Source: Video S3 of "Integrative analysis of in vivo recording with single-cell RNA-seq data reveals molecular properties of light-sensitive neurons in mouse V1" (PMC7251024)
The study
The authors use two-photon calcium imaging and whole-cell patch clamp in lightly anaesthetised adult male C57 mice to classify single layer 2/3 V1 neurons by their behaviour during visual stimulation, then collect cell contents for RNA sequencing.

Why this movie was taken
To record calcium and membrane voltage from one patched neuron at the same time during visual stimulation. Cells are loaded with the calcium indicator Cal-520 AM (green channel, shown in grey; brighter when calcium rises). The yellow arrow marks the target cell, dashed yellow lines the glass electrode. The movie opens with a labelled image; later, imaging is on the left and two plots on the right: calcium signal (df/f) above, electrophysiology (mV) below, both over about 90 s. Red steps mark light stimulation. The protocol is a drifting black-white grating shown to the right eye for 5 s, 15 s between stimuli, 5 repeats. Imaging was at 30 frames/s, about 120 µm deep. A clock is printed on the later image; playback speed is not stated. Scale bar 20 µm.

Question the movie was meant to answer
How do calcium and membrane voltage in the patched neuron behave during and between stimuli, and how do the two signals relate?

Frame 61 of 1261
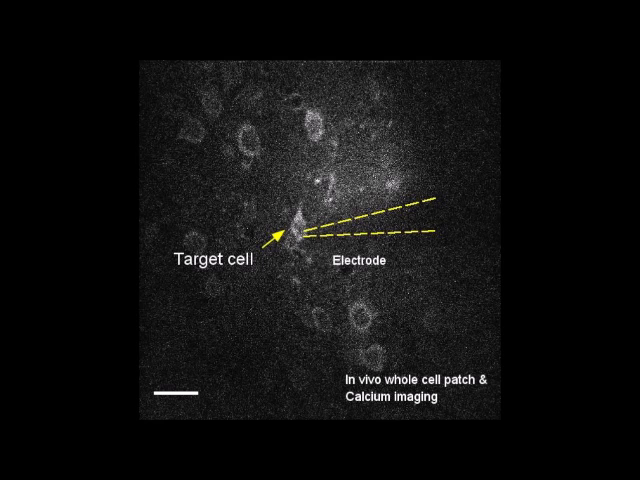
These are layer 2/3 neurons in the visual cortex of a living, lightly anaesthetised mouse, and one of them is being recorded through a glass electrode. In mouse V1 generally, a drifting grating drives retinal and thalamic activity that reaches these cells largely through layer 4 and local circuits. Excitatory and inhibitory inputs sum at the membrane; if the cell reaches threshold it spikes, and each spike opens voltage-gated calcium channels. Cal-520 reports the resulting calcium, which clears far more slowly than the voltage change, while the patch electrode also reads the subthreshold input that somatic calcium largely misses. The experiment asks whether this neuron responds to the grating and how closely its calcium follows its voltage.

For now the network gives only a baseline picture. Several somata hold dye in a cytoplasmic rim around a darker nucleus, as expected of intact, loaded cells. The target retains dye too, and its soma tapers into a short process, probably the base of a dendrite, though that alone does not prove it is pyramidal. The electrode outline meets its flank, with diffuse labelled neuropil nearby. Brightness differences between cells may reflect loading or focus rather than activity, and with no traces yet shown, the target's firing state is unknown.

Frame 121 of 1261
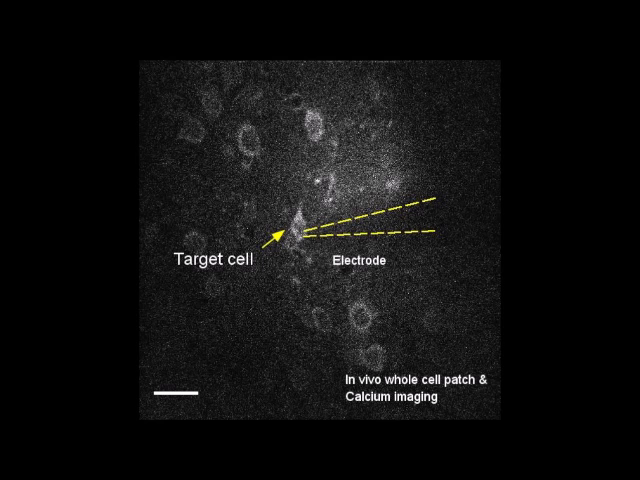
The target neuron and its neighbours show no visible change in calcium: the same somata keep the same Cal-520 signal, and even the fine grain of the image seems to repeat. The opening view therefore looks like a held still, so this constancy cannot be read as neuronal silence. Live neurons could have fired or received synaptic input without it appearing here.

When the overlay blinks off, the target's flank is uncovered and its dye-filled soma and tapering process look continuous, with no obvious swelling or rupture. No bright pipette shows along the outlined path, so the electrode probably carries little dye visible in this channel, and the contact itself has to be taken from the annotation. Whether the seal is good and the cell healthy will have to be judged from its resting potential and spikes once the voltage trace appears.

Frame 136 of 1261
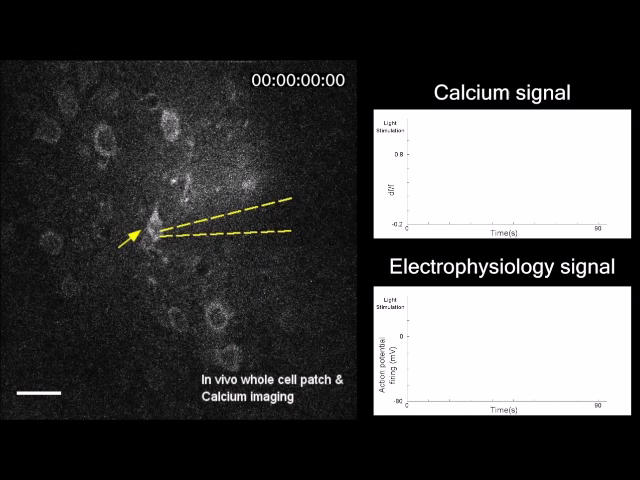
The target neuron is at time zero of its recording: the clock reads zero and both plots are empty, so neither its resting potential nor its firing is known yet, and no grating is marked. The target and its neighbours keep the same Cal-520 pattern as in the opening still, with no visible calcium change.

The voltage axis runs from −80 mV to above 0 mV, wide enough to hold both a typical cortical resting potential and overshooting spikes. In other recordings, layer 2/3 neurons in anaesthetised mice rest well below threshold and fire sparsely, while slow network fluctuations move their membrane without necessarily causing spikes. If this cell behaves that way, its voltage should wander while its calcium stays nearly flat, and calcium should rise mainly after spikes or bursts. The stretch before the first stimulus will matter because it separates spontaneous firing from a response to the grating.

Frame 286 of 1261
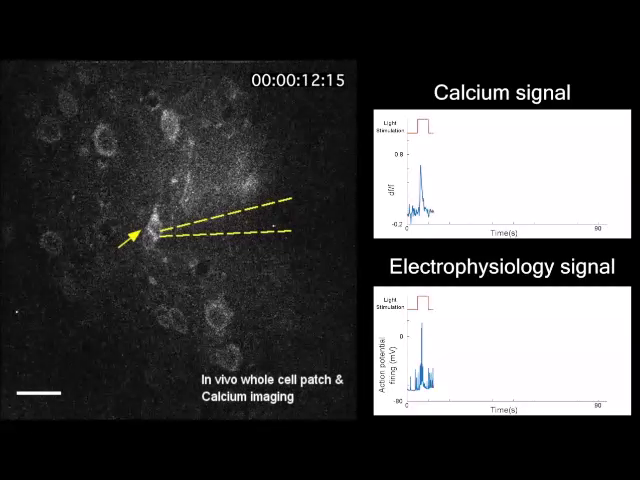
The target neuron fires about 1.4 s after the first grating begins, and calcium floods its soma. From a rest near −65 mV it produces overshooting action potentials to about +15 mV, probably a brief burst, though the compressed trace hides the spike count. Cal-520 climbs steeply to a df/f near 0.65; opening of voltage-gated calcium channels would explain the jump, and buffering and extrusion would then clear it within about two seconds, while the grating is still on. A dimmer soma pressed against the target does not brighten, so the signal belongs to the patched cell.

It is not alone. A ring-shaped soma about 45 µm away rises by roughly 0.6 at the same moment and two dimmer neighbours by 0.3–0.45, so the grating recruits a local group. The ring-shaped cell and two others also brighten at about 4.5 s, before the grating, while the target's membrane is depolarising below threshold.

Smaller depolarisations of roughly 25 mV, before the grating and clustered around its end, leave the target's calcium near baseline. They are probably synaptic input below threshold, though clipped spikes are possible. Calcium rises in the soma itself about 0.4 s before the spike is plotted, more likely a trace-alignment offset than biology. Resting potential and overshoot suggest a healthy cell, but one trial cannot prove visual drive.

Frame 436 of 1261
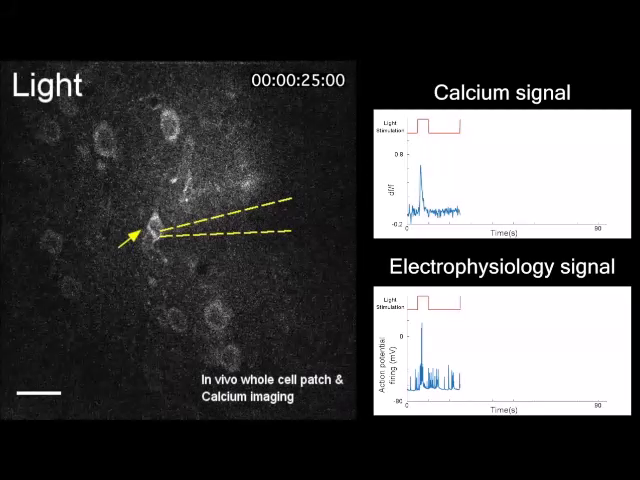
Between gratings, the target neuron keeps receiving bursts of input but fires no overshooting spikes, and its calcium stays at baseline. Its membrane returns to about −65 mV after each brief depolarisation. The cluster that began as the first grating ended runs to about 14 s, a mostly quiet stretch follows, and more peaks of about −44 to −36 mV appear from 19 to 21.5 s. Those later events come with no stimulus, so ongoing network activity is a likelier source than a pure response to grating offset.

The surrounding cells support that reading. Two lower neighbours brighten together at about 13 s, df/f about 0.4 and 0.3, during the target's own cluster, and another soma shows a smaller transient near 18.5 s. Nearby neurons are therefore firing in the dark while the target only depolarises.

The flat Cal-520 trace strengthens the subthreshold interpretation: a dense run of spikes should have summed into a visible rise, although a lone clipped spike could hide in the noise. Peaks this high without full spikes are unusual, so spikelets or dendritic events remain possible. The second grating is just starting at 25 s, and will test whether the first burst was stimulus-driven.

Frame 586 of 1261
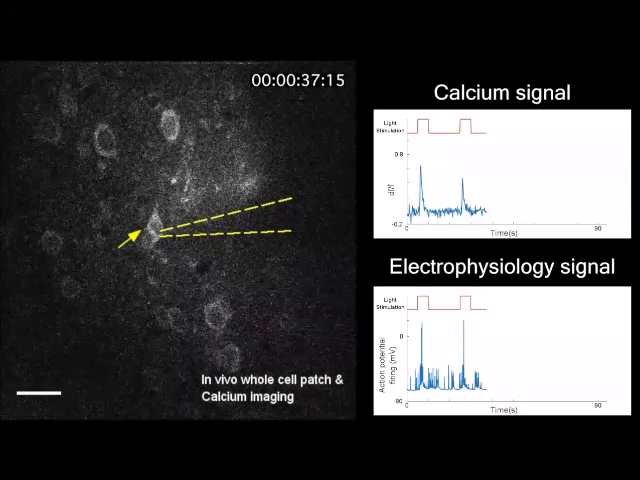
The target neuron fires again about 1.3 s after the second grating begins, so visual drive is now a better explanation than chance, though two trials leave that open. Its spike overshoots to about +20 mV, but Cal-520 peaks near 0.45 df/f, below the first response, and falls back within a second or two. The spike trace is also thinner, so fewer action potentials probably let in less calcium; adaptation or a different network state could explain that.

The strongest response now belongs to a neighbour: a small labelled profile beside the ring-shaped soma, perhaps the cap of a cell just out of focus, climbs in two steps to a df/f near 1.4, peaking together with the target at 26 s. The ring-shaped soma that answered the first grating stays nearly silent. The same stimulus therefore recruits a different mix of cells, so each cell's variability is not simply the whole group weakening.

The target's membrane then stays near rest through the remaining grating, which fits transient drive or later inhibition. About 1.5 s after offset, at 31.5–33.5 s, a cluster of small depolarisations reaches roughly −45 mV while calcium stays near baseline. Its recurrence hints at an offset-related response, but similar events occurred without a stimulus. Calcium again leads the spike by about half a second; this repeated lead supports an alignment error.

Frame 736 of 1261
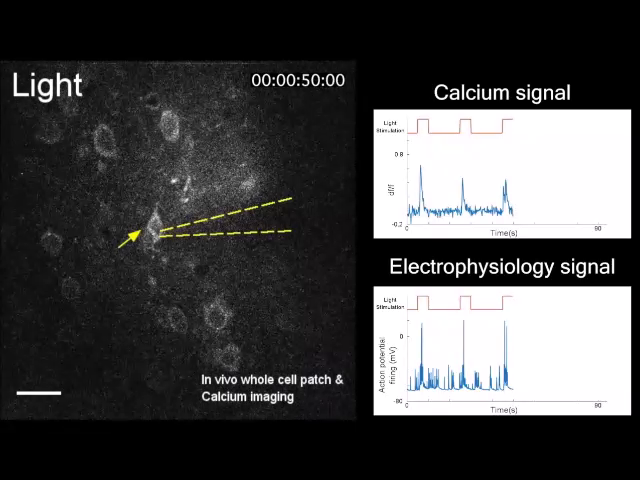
The target neuron fires to a third grating in a row, which makes visual drive much more likely than chance, but this time it fires in two separate episodes. Overshooting spikes are plotted roughly 0.6 and 1.6 s after onset, and Cal-520 shows paired peaks near 0.35 and 0.45 df/f, about a second apart. Calcium has not fully cleared before the second episode, so leftover calcium probably helps make that peak larger.

Neighbours share the pattern. The small profile beside the ring-shaped soma and, more weakly, the ring-shaped soma itself brighten in the same two episodes, while two other cells join only the first. A common timed drive is therefore more likely than a quirk of this cell: successive grating bars crossing overlapping receptive fields would do it, as would a shared network fluctuation. By 50 s the target's calcium is back near baseline and its membrane near rest, so the response again ends before the stimulus does.

Before onset, isolated depolarisations to about −40 mV at roughly 39 and 43 s leave calcium flat, again consistent with subthreshold input. At 45.7 s the target's soma is already brighter and its calcium trace rising, yet no overshooting spike is drawn, so the voltage plot probably runs late relative to the imaging.

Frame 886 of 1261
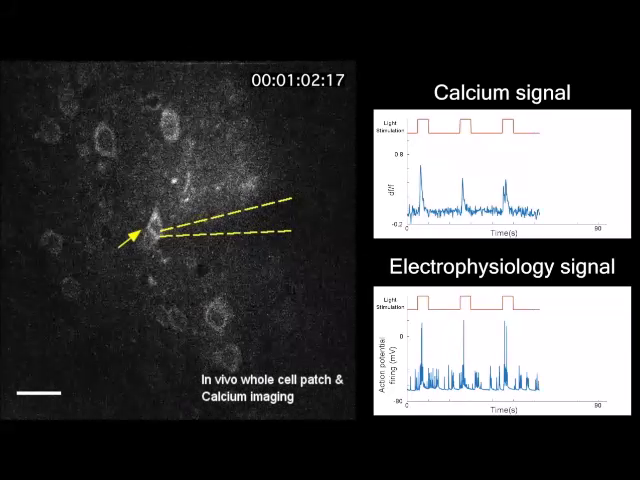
The target neuron has returned to its resting regime between gratings: it still receives input but fires no overshooting spikes, and its calcium stays flat. From about −65 mV its membrane jumps briefly toward roughly −50 to −38 mV in small groups near 53, 56 and 61 s, while Cal-520 shows only baseline noise. This is the third gap with the same split. Local calcium entry at dendrites or synapses could accompany these events without reaching the soma, and a lone small spike could still be lost in the noise.

Several of these events have a partner in the surrounding tissue. Two cells below the target brighten together near 50.5 s and again near 60 s, df/f about 0.3–0.5, and the ring-shaped soma rises by about 0.25 near 53 s, each close to a depolarisation of the target. That favours shared bursts of network activity, arriving here as synaptic input that does not reach threshold. Only a slight event, to about −52 mV, comes within a second of grating offset and the rest are spread through the dark interval, which weakens the idea of a dedicated offset response. The grating has made the target fire each time, perhaps through stronger or better-synchronised excitation.

Resting potential and soma shape remain stable, so the recording appears healthy. The fourth grating is due near 65 s.

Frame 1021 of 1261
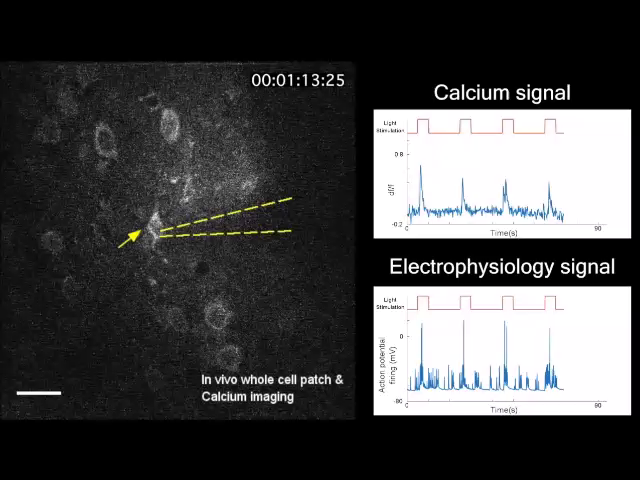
The target neuron fires to the fourth grating, making four responses in four trials, so it is reliably driven by the stimulus even though the strength varies. Its membrane begins a dense run of depolarisations to about −35 mV near onset, then crosses threshold about 2 s in, overshooting to roughly +10 mV. Cal-520 rises to about 0.4 df/f and falls back before offset. Similar depolarisations surround the spike and continue to about 70.7 s, so the grating probably keeps exciting the cell while only a brief peak of input reaches threshold. That differs from trial two, where input subsided soon after firing.

Neighbours respond first this time. The small profile beside the ring-shaped soma and two dimmer cells, one on each side of the target's lower end, brighten by 0.2–0.4 about 0.75 s after onset, a full second before the target's calcium jumps. The target is thus depolarised but below threshold while cells around it fire.

From about 71 s to nearly 74 s the membrane is almost flat, further weakening the idea of an offset response. Calcium peaks remain below the first, consistent with fewer spikes or adaptation, though dye bleaching could contribute. Baseline dips before and after this response are shallow. The later one shows at the tapering end of the soma and not its middle, while cells shift sideways by less than 0.2 µm; a slight focus change or noise is likelier than a true fall in calcium.

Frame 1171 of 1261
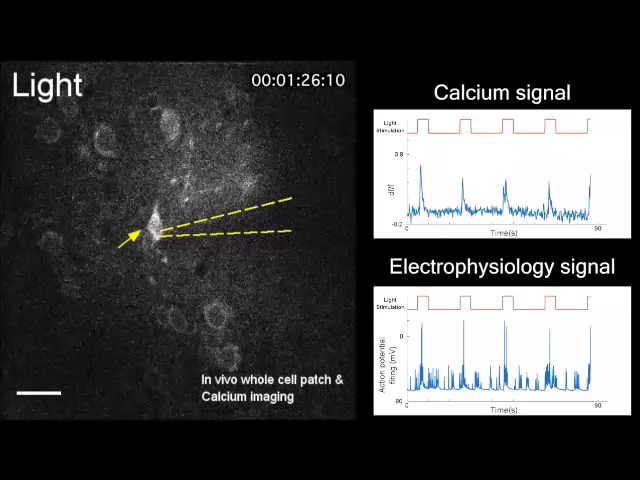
The target neuron fires to the fifth grating, so it has now responded in all five trials. About 1 s after onset its membrane overshoots to roughly +10 mV, and Cal-520 climbs in two steps to about 0.5 df/f, brightening the soma and tapering process within about two seconds of a dim baseline. The peak may not be complete, yet it already exceeds the fourth response. That argues against steadily deepening adaptation or bleaching and favours trial-to-trial variation in network state and spike number.

Before this, without a grating, depolarisations to roughly −44 mV near 74.5 s and from about 78.5 to 81 s again left the target's calcium at baseline. During the second group an upper-left neighbour and then the ring-shaped soma show modest transients, near 79 and 80 s, so part of the local network was active while the target stayed below threshold. Its membrane was then quiet for over 3 s before onset, so the cell was not already firing.

The grating also drives neighbours: the small profile beside the ring-shaped soma rises by about 0.4 within half a second of onset, and a dimmer cell follows by about 0.25. The neuropil brightens too. Part of this is leaked stimulus light, because the dark vessel shadows gain a similar amount, but an extra rise of about 5% in the first two seconds probably reports nearby axons and dendrites. Calcium decay for this response is still to come.

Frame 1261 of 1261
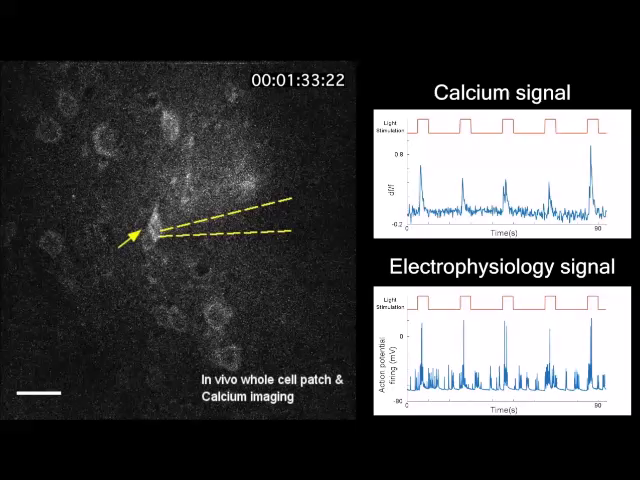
The target neuron keeps firing into the fifth grating and builds its largest calcium response. After the spike already seen, its voltage trace gains another overshoot to about +20 mV roughly half a second later, with depolarisations to about −35 mV around it. Cal-520 peaks near 0.9 df/f, above even the first trial. Closely spaced spikes probably added calcium faster than the cell could clear it. This strengthens the case against progressive adaptation or bleaching and suggests that input strength varied between trials.

Calcium then falls to near baseline before the grating ends, and the darker nucleus becomes distinct again as the soma dims. Neighbours stay active longer: the small profile beside the ring-shaped soma rises with the target near 86.7 s and again, with three lower cells, near 89 s, while the target gives only a small depolarisation. Around 92–93 s the target shows another small depolarisation without calcium, as one lower neighbour lights up.

Across five trials, every clear calcium transient in the target accompanies overshooting spikes during a grating, while the frequent smaller depolarisations leave its calcium near baseline. Somatic calcium therefore reports this cell's spiking output but misses much of its input, some of which probably comes from the local activity seen in its neighbours.

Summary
This layer 2/3 neuron in mouse visual cortex receives frequent excitatory input but turns it into spikes sparingly. Its membrane rests near −65 mV throughout. Brief depolarisations to about −50 to −35 mV, probably synaptic, occur before, during and between gratings and leave somatic calcium near baseline. During each grating the cell fires overshooting spikes: about 1.4 s after onset at 5 s (first), 1.3 s after 25 s (second), 0.6 and 1.6 s after 45 s (third), 2 s after 65 s (fourth), and 1.2 and 1.7 s after 85 s (fifth). Cal-520 peaks near 0.65, 0.45, 0.35 then 0.45, 0.4 and 0.9 df/f respectively, most likely because spikes open voltage-gated calcium channels. Buffering and extrusion would then return calcium to near baseline within about two seconds, before the grating ends. The neuron therefore responds on all five trials with variable strength and no steady decline. It belongs to an active local network: one small neighbouring profile also responds to all five gratings, other cells respond on some, and several fire in the dark.

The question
The movie answers this clearly at the level of events and partly in quantitative terms. During gratings, every clear calcium transient in the target accompanies overshooting spikes (frames 286, 586, 736, 1021, 1171, 1261). Between gratings, voltage stays active with smaller depolarisations while calcium remains flat (frames 436, 886). Somatic calcium thus follows spiking output and misses much of the input. Compressed spikes prevent counting, so calcium cannot be calibrated per action potential, and a lone or clipped spike could be missed. Calcium in the soma itself rises 0.2–0.5 s before the plotted spike, so the voltage trace is probably misaligned and true latency cannot be measured.

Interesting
First, firing is confined to a short part of each 5 s grating, with two episodes in the third and fifth. In the third, two neighbours brighten in the same two episodes, which favours a shared drive such as grating bars crossing overlapping receptive fields, or a network fluctuation; inhibition or adaptation could shorten it. Varying grating phase and speed while recording synaptic conductances would separate them.

Second, calcium peaks vary about twofold and the last is largest. The set of responding neighbours also changes: a ring-shaped soma answers strongly only the first grating, while the small profile peaks in the second. Partial recruitment is expected, since about half of superficial layer 2/3 cells in mouse V1 respond to gratings in other work (PMC7092962). Changing network state or spike number is likely, and progressive adaptation or bleaching is unlikely to dominate. Many more trials, with full-rate voltage and local field potential recordings, would test this.

Third, depolarisations of 20–30 mV often fail to produce full spikes. In the dark, neighbours' calcium transients tend to fall close to these events, which supports shared network bursts arriving as synaptic input, although the target depolarises so often that some matches are chance. Spikelets or clipped spikes remain possible. Expanded traces would reveal their waveform, hyperpolarising the cell should enlarge excitatory synaptic events, and dendritic imaging could detect calcium entry the soma misses.

